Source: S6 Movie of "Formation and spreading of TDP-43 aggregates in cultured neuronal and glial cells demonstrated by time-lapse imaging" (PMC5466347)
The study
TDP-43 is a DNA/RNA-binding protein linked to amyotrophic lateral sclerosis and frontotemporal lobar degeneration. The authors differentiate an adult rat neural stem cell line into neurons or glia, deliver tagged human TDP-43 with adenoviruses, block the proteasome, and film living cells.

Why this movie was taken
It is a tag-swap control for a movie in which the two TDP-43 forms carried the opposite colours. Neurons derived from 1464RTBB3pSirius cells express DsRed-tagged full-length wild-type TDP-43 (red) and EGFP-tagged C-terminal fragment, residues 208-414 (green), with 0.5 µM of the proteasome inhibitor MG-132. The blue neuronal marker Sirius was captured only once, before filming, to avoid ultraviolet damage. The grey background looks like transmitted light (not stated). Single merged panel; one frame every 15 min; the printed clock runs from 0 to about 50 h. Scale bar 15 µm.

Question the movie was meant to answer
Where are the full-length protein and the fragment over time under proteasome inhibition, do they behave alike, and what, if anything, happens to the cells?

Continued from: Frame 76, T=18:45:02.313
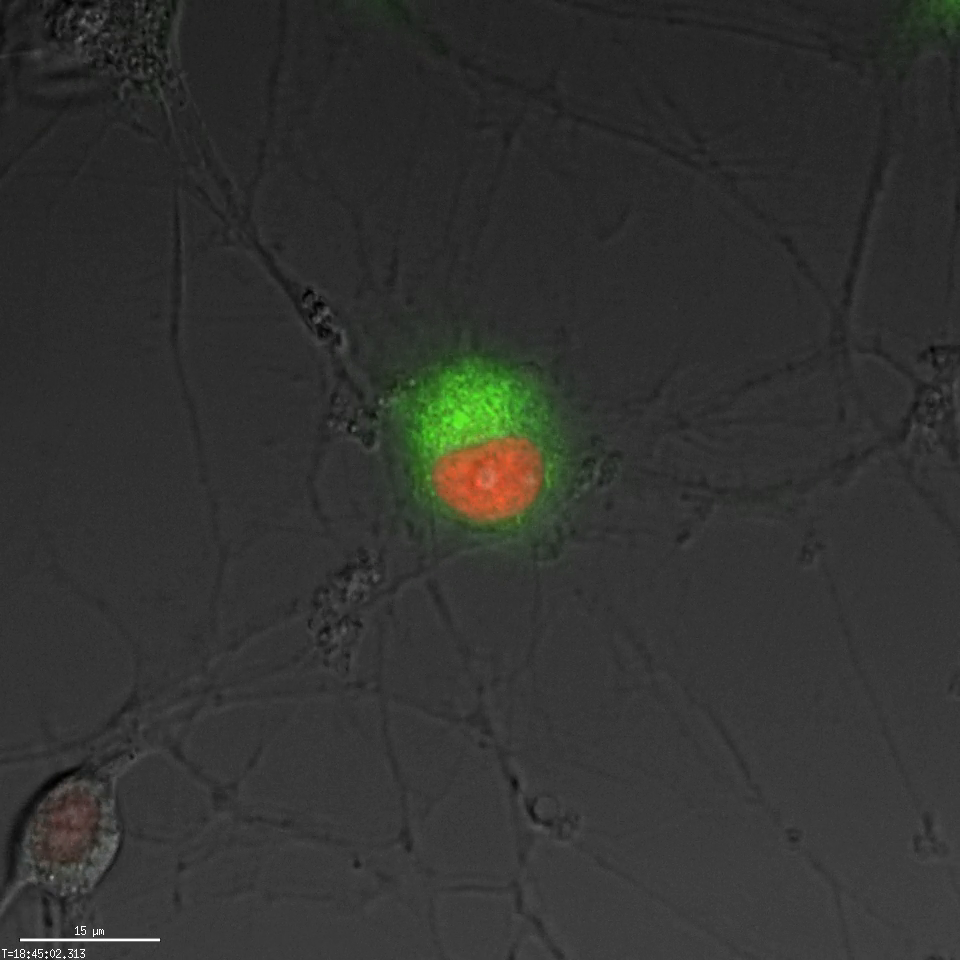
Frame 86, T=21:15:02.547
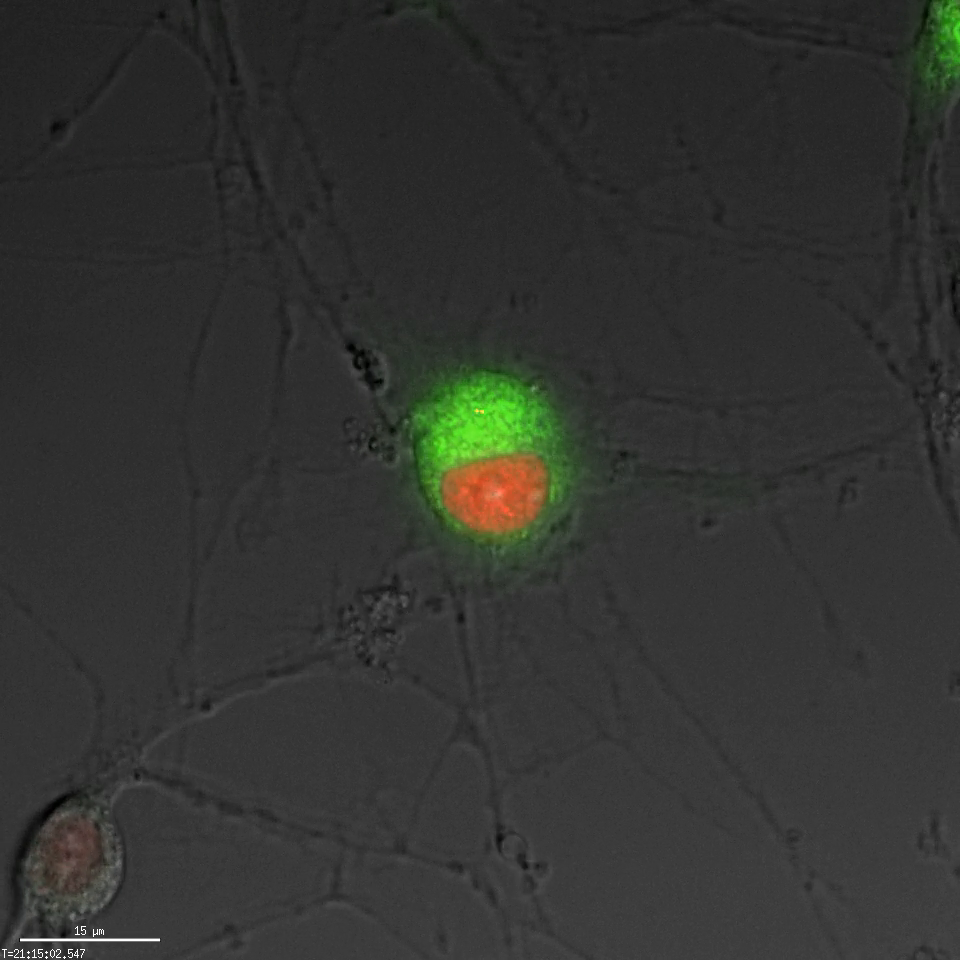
The central neuron now shows its first distinct DsRed–full-length TDP-43 signal inside the fragment-rich cap: a pair of tiny puncta, absent at 21:00 and visible by 21¼ h. They could be early co-aggregates holding newly made full-length protein that was captured before import, or exported protein. DsRed oligomers, a lysosome drifting into focus or autofluorescence would look similar, so persistence and growth are the test. The nucleus still holds nearly all DsRed behind a sharp border, which argues against general leakage; its granules sharpen at the same time, so a focus shift may contribute.

EGFP–208-414 keeps brightening throughout the cap. The old central spot no longer stands out, but much of the cap is now close to the brightest level the picture can show, so a dense focus could persist unseen there. A second fragment-rich neuron edges into view beside a thick bundle of processes, its cytoplasm finely mottled and also without a dominant inclusion as far as it can be seen, so diffuse accumulation is not peculiar to the central cell.

The soma remains rounded and attached, moving about 2 µm. The neighbouring process's dark vesicle cluster advances about 7 µm toward it, while the granular soma withdraws from view again.

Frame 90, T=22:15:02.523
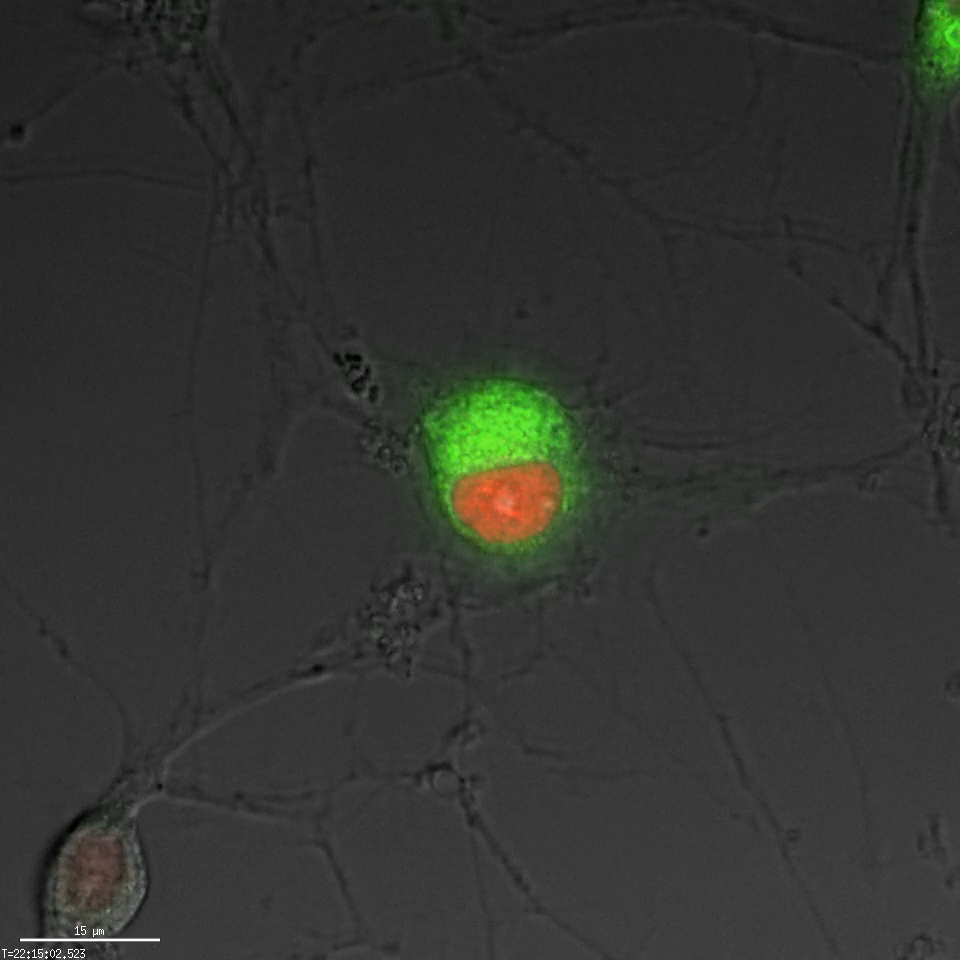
The central neuron fails the test for early co-aggregation: the paired DsRed puncta in its fragment-rich cap are gone by 21½ h and do not return. A growing TDP-43 aggregate should persist, so I now favour a mobile lysosome or other vesicle crossing the focal plane over captured full-length protein, although dispersal or a move out of focus is possible. EGFP–208-414 stays concentrated beside the nucleus as a fine mottle without an inclusion. Full-length DsRed–TDP-43 remains nuclear behind a sharp border, so accumulated fragment is still not visibly drawing it out.

The surrounding processes remain active. The dark vesicle cluster advances about 4 µm toward the central neuron until 21¾ h, then recoils about 6 µm within 15 minutes, as if tension or adhesion suddenly changed. A dark swelling travels about 12 µm along the lower neighbour's neurite, away from its soma. That is far slower than fast axonal transport, so it is probably a migrating varicosity rather than a single motor-driven vesicle.

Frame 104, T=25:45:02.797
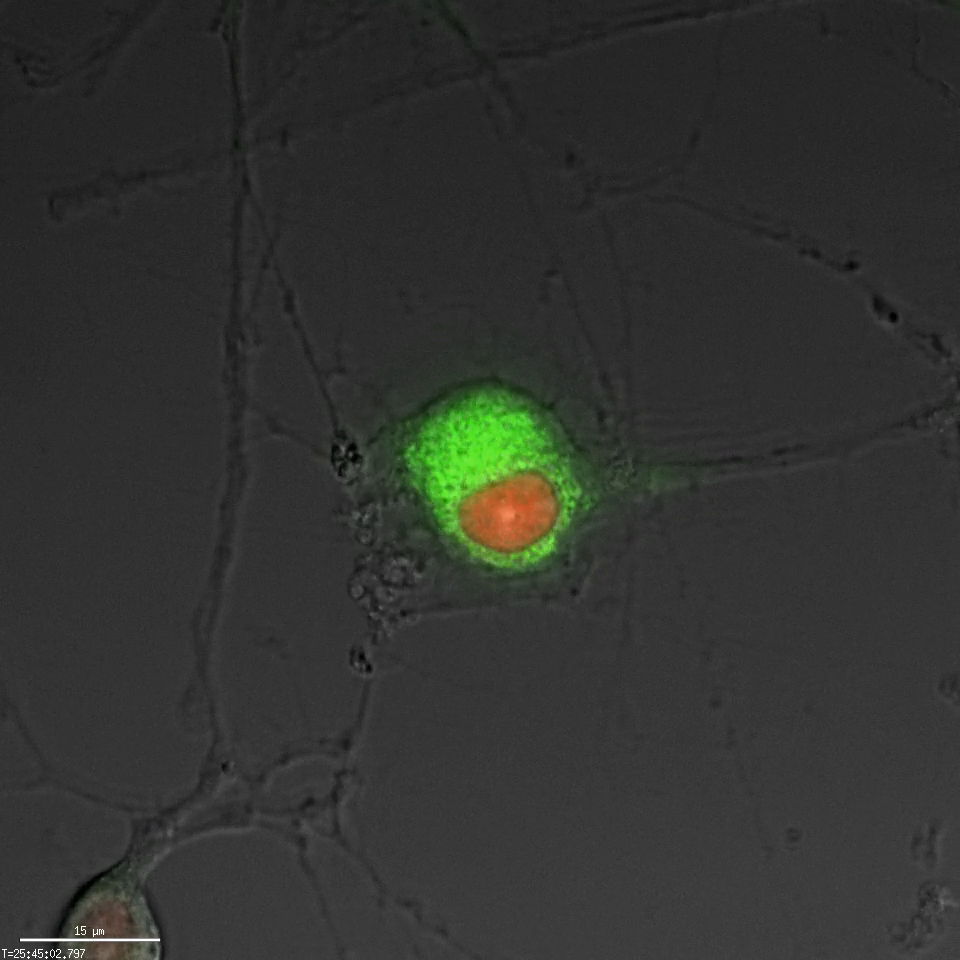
The central neuron abruptly rearranges its nucleus and cytoplasm after three quieter hours, yet still separates the two TDP-43 forms. EGFP–208-414 brightens gradually until 25½ h. At 25:30 the nucleus contracts by about a tenth in area and its DsRed–full-length protein becomes correspondingly denser, with no change in total, so this is compaction rather than new import. By 25:45 the nucleus has lost about a fifth of its total DsRed and turned from a dome into a smaller oval. This may be the first failure of nuclear retention, although no cytoplasmic DsRed gain is visible and a focus shift could contribute.

The soma is about 3 µm broader by then, and coarse, fragment-filled cytoplasm wraps the far side of the nucleus. The soma may have spread as cytoskeletal tension changed. Because the flat nuclear side relaxes while fragment is still abundant, an enlarging cap alone is unlikely to have caused the flattening. EGFP is clearer at the base of a neurite, so fragment probably enters it without forming an inclusion.

The lower vesicle-rich clump returns about 5 µm toward the flank, trailing a taut neurite, while the dark cluster slides about 9 µm down alongside it; changing adhesion and traction probably move both.

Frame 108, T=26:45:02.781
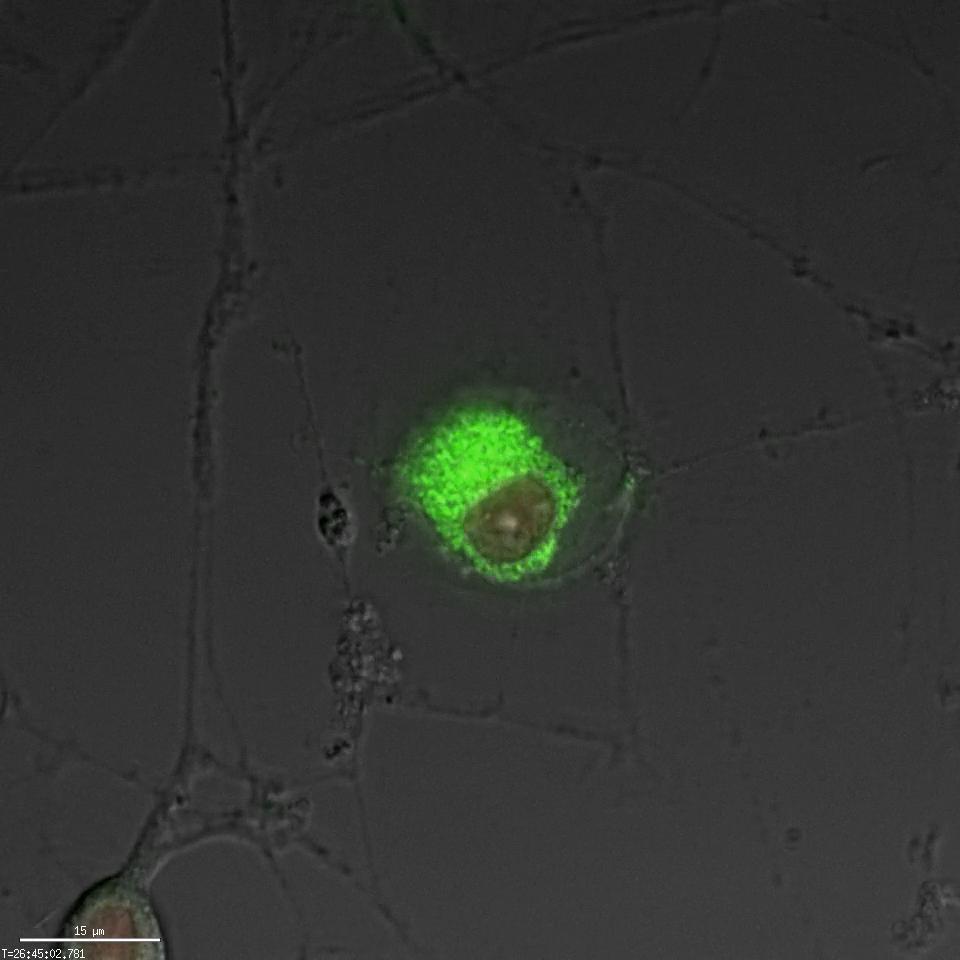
The central neuron appears to be dying by swelling until its membranes fail. From 26:00 a smooth, organelle-poor lobe carrying faint EGFP–208-414 balloons from the soma, reaching its broadest by 26:30. The nucleus rounds up and re-expands by about a tenth between 26:00 and 26:30, as osmotic swelling would produce, while its total DsRed falls by about a quarter from 25:45, so its barrier probably leaks before the final break. Within the next 15 minutes about three quarters of the remaining nuclear DsRed–full-length TDP-43 vanishes, and the lobe loses its EGFP haze, becoming a clear shell. The bright spot left in the nucleus is refractile in transmitted light, so it is probably nucleolar material rather than retained DsRed. The neighbour's DsRed nucleus stays similar, arguing against an illumination change, and proteasomal degradation would be implausibly fast here. Rupture of both plasma membrane and nuclear barrier probably let soluble protein escape; DsRed does not build up in the lobe.

The coarse EGFP granules remain, so much of the fragment is probably bound, aggregated or trapped in organelles, though still not one inclusion. The neurite has meanwhile thinned and beaded, and the vesicle-rich clump has pulled about 5–8 µm from the flank. The broadening I attributed to spreading at 25¾ h was more likely early swelling.

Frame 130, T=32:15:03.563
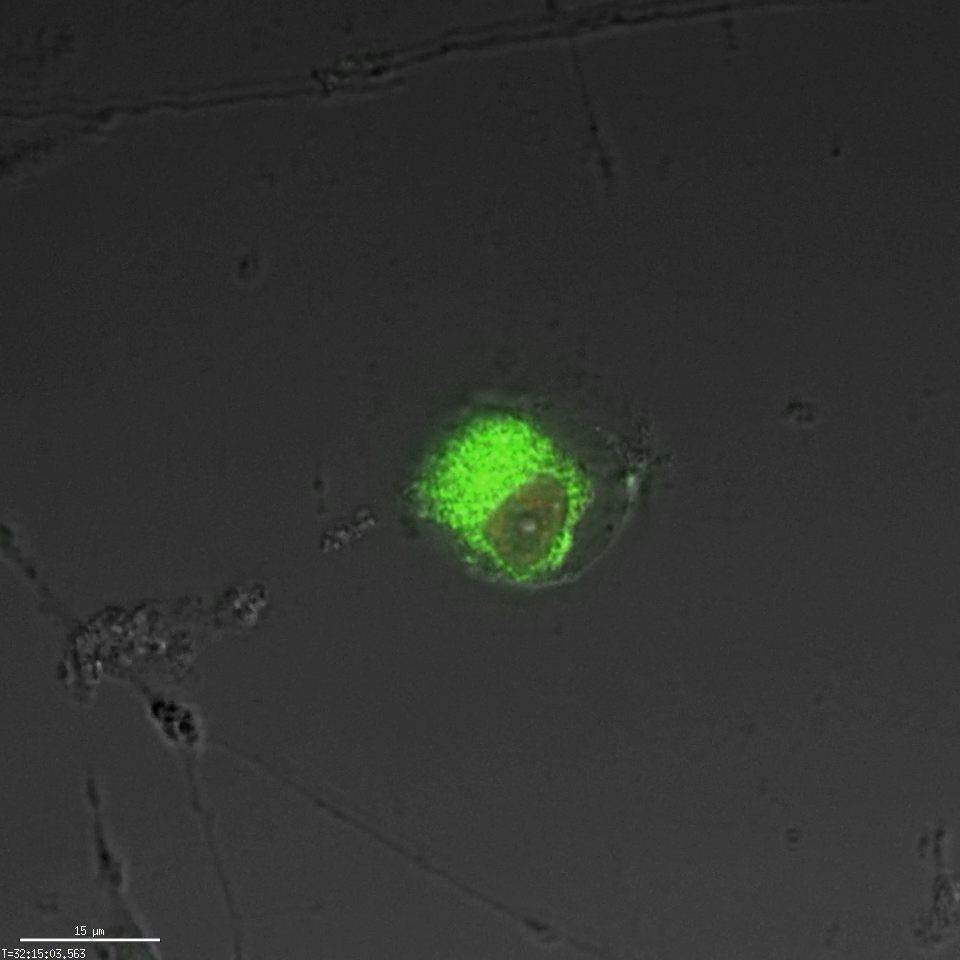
The central neuron is now a permeabilized corpse that retains most of its granular fragment and almost none of its full-length protein. It shifts only 1–2 µm in 5½ h, its clear shell stays open, and it breaks into no apoptotic bodies, which favours lytic death or secondary necrosis. By 27:00 nuclear DsRed is down to a few per cent of its level before the swelling, so full-length TDP-43 was largely soluble. The nucleus then becomes more angular.

From about 27½ h the DsRed channel slowly climbs again, roughly threefold above its minimum in the nucleus by 32:15, patchiest near the edge, and more modestly within the EGFP granules. A ruptured cell is unlikely to be making protein. Late maturation of trapped DsRed, a growing autofluorescence, or oxidation of EGFP to a red form, which light and electron acceptors can drive (PMC6829896), are likelier, so this channel no longer reports full-length TDP-43 cleanly. EGFP–208-414 granules persist, strengthening the case that they are immobilized, though aggregated and organelle-trapped protein remain indistinguishable.

Living neighbours withdraw their processes, leaving granular remnants near the corpse. The dark vesicle cluster rises about 10 µm, then drops roughly 20 µm between 28½ and 29½ h into the lower clump and moves on. The neighbour keeps its DsRed nuclear as its soma leaves view, with no visible lysis.

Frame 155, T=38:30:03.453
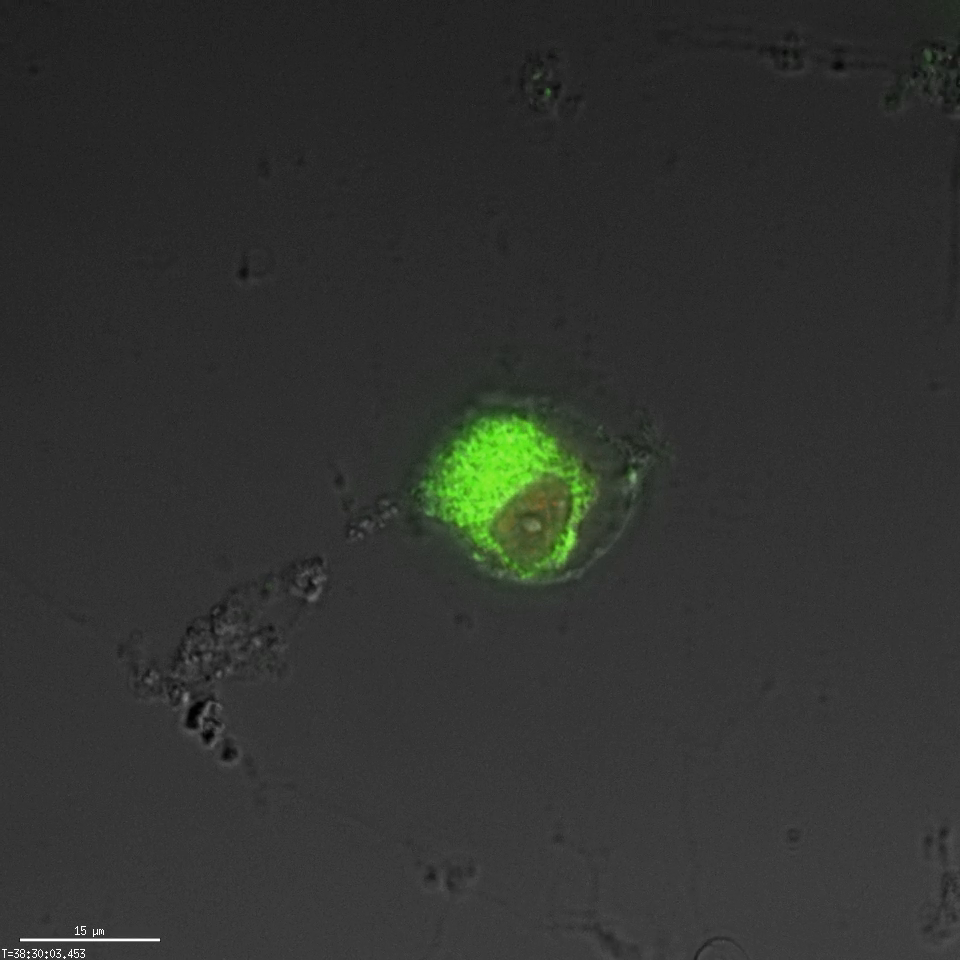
The dead central neuron is now structurally stable: over another 6¼ h it shifts by less than about 2 µm, its shell stays open, and its EGFP–208-414 granules keep their texture. Retention for roughly 12 h after the soluble pool escaped means most remaining fragment is immobilized, though not necessarily as aggregate; the densest part is too bright in the picture to reveal a slow loss. The DsRed channel keeps rising, by about half in the nucleus and also among the fragment granules. Because this continues in a dead cell, tag maturation or oxidation, or autofluorescence, explains it better than full-length TDP-43 moving, and it prevents a firm claim that death leaves the two forms unmixed.

The surrounding network probably degenerates or retracts. Between 34¼ and 35½ h the thick processes below the granular clump disappear; the dark vesicle cluster, which had travelled many micrometres, then barely moves, and its remaining thin neurite becomes beaded and faint. The clump also creeps about 7 µm toward the corpse, mostly before 35½ h, perhaps recoiling as tension from those processes is lost.

The upper neurite bundle breaks into lumps and leaves view, stranding a granular clump with EGFP specks that rode on it from the start of this interval and stands alone by about 36¼ h. It is probably a shed varicosity or neurite debris carrying fragment, although autofluorescent vesicles could look similar.

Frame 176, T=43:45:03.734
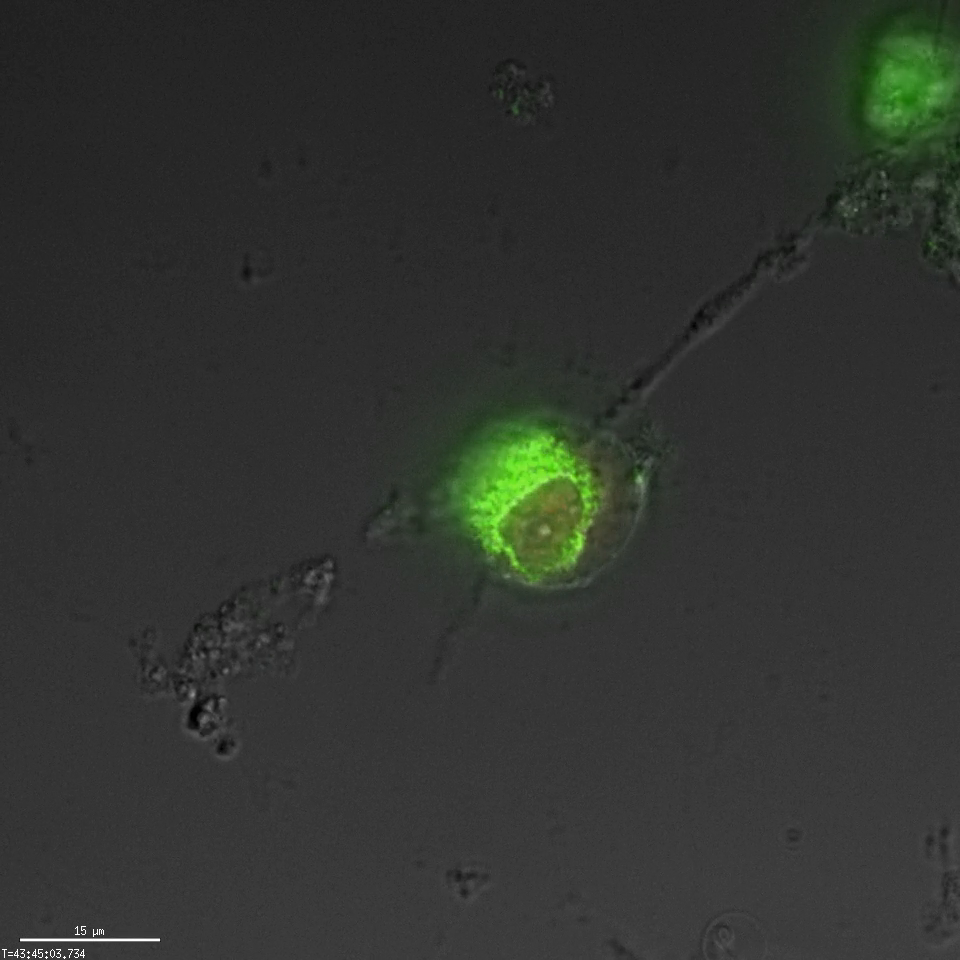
A living process is now pulling on the corpse, ending its long mechanical quiet. Between 39½ and 40¼ h a neurite curves toward the dead neuron with fine branches at its tip. By 41 h it runs straight to the rim, then thickens and becomes granular. Thin processes emerging beyond the corpse from about 41½ h suggest its tips crawl over or under the body. An EGFP–208-414-bright neuron enters at the other end and is probably its source, so some surrounding neurons still extend processes despite MG-132, qualifying my picture of network degeneration.

By 43¾ h the corpse's outer fragment-rich side blurs and its sharp border draws in by about 5 µm, while the nucleus shifts only 1–2 µm. Traction has probably tilted or lifted it, so the smaller sharp area need not mean fragment loss. A faint DsRed-channel haze in the shell grows through this interval, beginning before the tilt, so redirected nuclear signal cannot be the whole explanation; slow leakage of residual full-length TDP-43 or the same non-specific reddening as the rest of the corpse could supply it. The nuclear boundary remains distinct, with EGFP granules outside it.

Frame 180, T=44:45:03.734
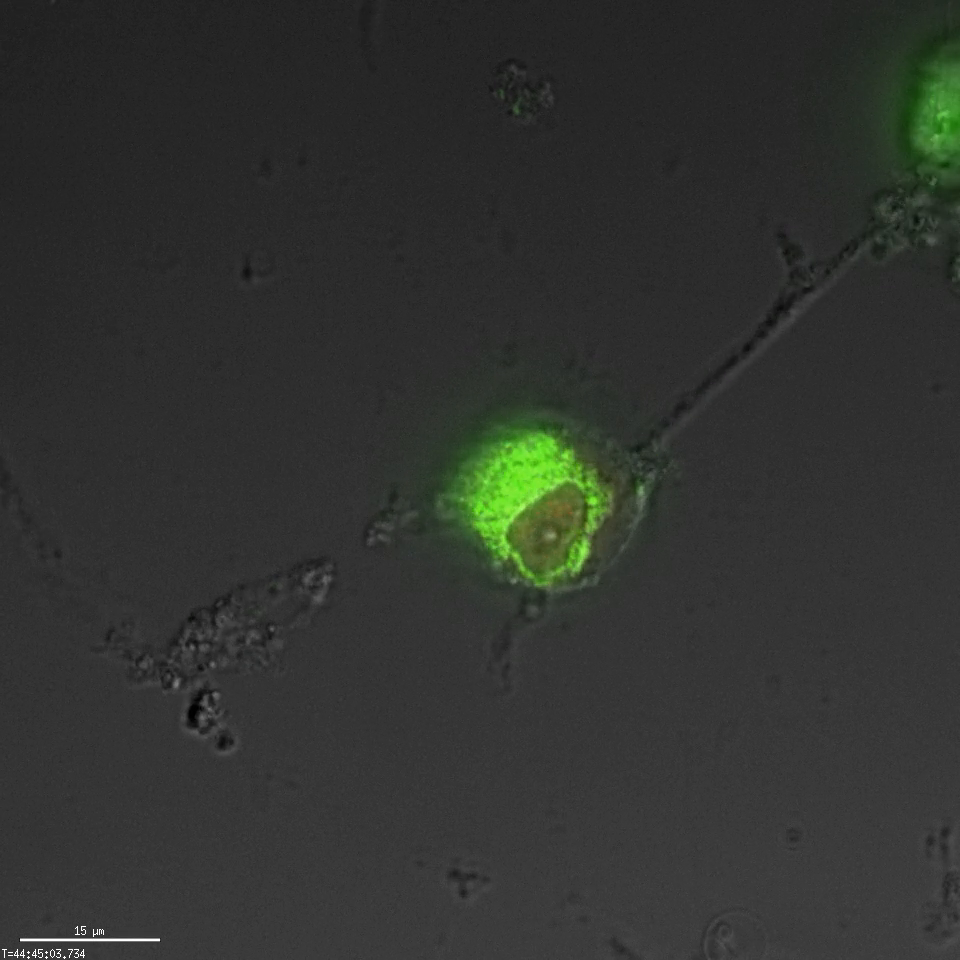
The corpse tips back toward its earlier position as the living process holding it is re-tensioned. Between 44½ and 44¾ h, the blurred outer side of its fragment-rich cytoplasm returns to sharp focus with a coarse EGFP–208-414 texture, while the nucleus shifts less than about 1 µm. This supports tilt rather than fragment loss as the cause of the earlier blurring. The DsRed channel still outlines the nucleus but also tints the granular cytoplasm, and the faint haze in the shell does not build up further over this hour, so ongoing leakage of full-length TDP-43 remains unproven.

The EGFP-bright neuron moves about 5 µm away. Its neurite's thickened segment slides back toward the soma, then thins into a straight cable with a side branch by 44¾ h, consistent with tension, as its contact slips about 5 µm along the rim to the granular tuft. The process beyond the corpse swings sideways and gains a small swelling at its base. Another thin process reaches toward the distant granular clump, so living neurites still explore these remains.

